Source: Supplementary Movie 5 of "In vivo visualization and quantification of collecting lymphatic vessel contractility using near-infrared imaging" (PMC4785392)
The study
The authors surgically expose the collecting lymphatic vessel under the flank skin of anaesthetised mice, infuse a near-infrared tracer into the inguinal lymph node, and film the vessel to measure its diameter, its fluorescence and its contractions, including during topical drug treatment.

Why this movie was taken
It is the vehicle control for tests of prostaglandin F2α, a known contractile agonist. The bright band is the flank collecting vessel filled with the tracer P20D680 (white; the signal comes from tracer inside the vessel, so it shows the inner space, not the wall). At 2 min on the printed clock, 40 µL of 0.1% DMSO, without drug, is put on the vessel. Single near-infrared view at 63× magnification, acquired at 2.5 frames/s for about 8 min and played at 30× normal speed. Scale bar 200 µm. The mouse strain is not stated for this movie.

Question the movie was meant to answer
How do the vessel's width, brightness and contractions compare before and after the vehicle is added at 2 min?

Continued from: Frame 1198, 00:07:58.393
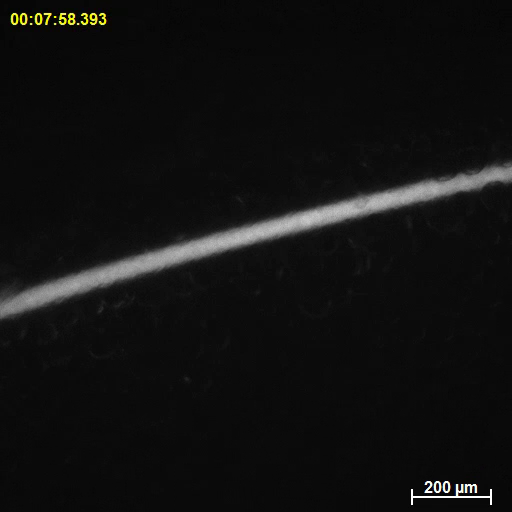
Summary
Lymphatic muscle around the flank collecting vessel contracts spontaneously, squeezing lymph onward, then relaxes so the lumen refills. In other work, pacemaker depolarisation, calcium entry and gap junctions drive this, and valves keep flow one-way; here only the tracer-filled lumen is seen.

Before vehicle, eight systoles closed the vessel at about 16, 30, 44, 61, 76, 90, 105 and 118 s, about four per minute. Each closed the far half from about 50 to 25–28 µm, mostly within 1.6 s, and half-reopening came about 6 s after closure. Lymph was often dim during refilling and flared as the next squeeze began.

The last of these beats began before the liquid arrived at 120 s, so the narrow lumen just after addition is its trough. The next beat came after 20 s and was shallow. Twenty-five beats followed the vehicle to the end of the film, each with full reopening.

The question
Answered for this vessel. Rate did not change: intervals averaged 14.6 s before (13.3–17.7 s) and 14.0 s after (11.6–18.7 s), apart from the single 20 s pause across the addition. Width and contraction depth did change. The far lumen opened to 53–60 µm instead of 50 µm and closed to 34–43 µm instead of 25–28 µm. Local expulsion, if the lumen is round, fell from about 70% to 43% in the first two beats, then stayed near 52–56%. Toward the notch, closure went from 46–31 µm to roughly 48–40 µm. Blur grew later, but the first shallow beats were as sharp as baseline. Brightness at the far end rose after the vehicle and then drifted down slightly; it is not a clean measure, because focus changed and tracer supply varied.

There was thus no arrest, constriction or speeding, but the vehicle period is not identical to baseline. Lower tone, higher filling pressure, wetting, cooling and DMSO cannot be separated. The same vessel, filmed later at the start of the 1 µmol/L prostaglandin F2α movie, still closed only from about 57 to 37 µm every 15 s. The agonist then shortened intervals to about 6–9 s and narrowed the open lumen to about 40 µm within a minute, a response unlike anything here.

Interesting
First, richer lymph often reaches the whole view 1–4 s before a squeeze, stretching the lumen by a few micrometres. A neighbouring segment may be contracting first and loading this one. When that pulse came early, near 198 s, the next beat was also early. Moderately sure of the pattern, unsure of the cause; imaging the upstream segment at the same time would test it.

Second, muscle shortening begins almost together along the view, but closure is deeper and finishes sooner at the far end. In other mouse lymphatics waves run at 8–10 mm/s (PMC7600536), too fast to follow here, so no wave direction can be read. Lymph passing through or weaker muscle could slow closure near the notch; faster calcium imaging would distinguish them.

Third, the oblique notch was probably not a valve. Its highlight vanished on wetting, and a ring-shaped outline remained at the same place, as if a rounded body lies on the vessel. In the study's Prox1-GFP movies valves appear as V-shaped leaflets; that reporter would settle it here.

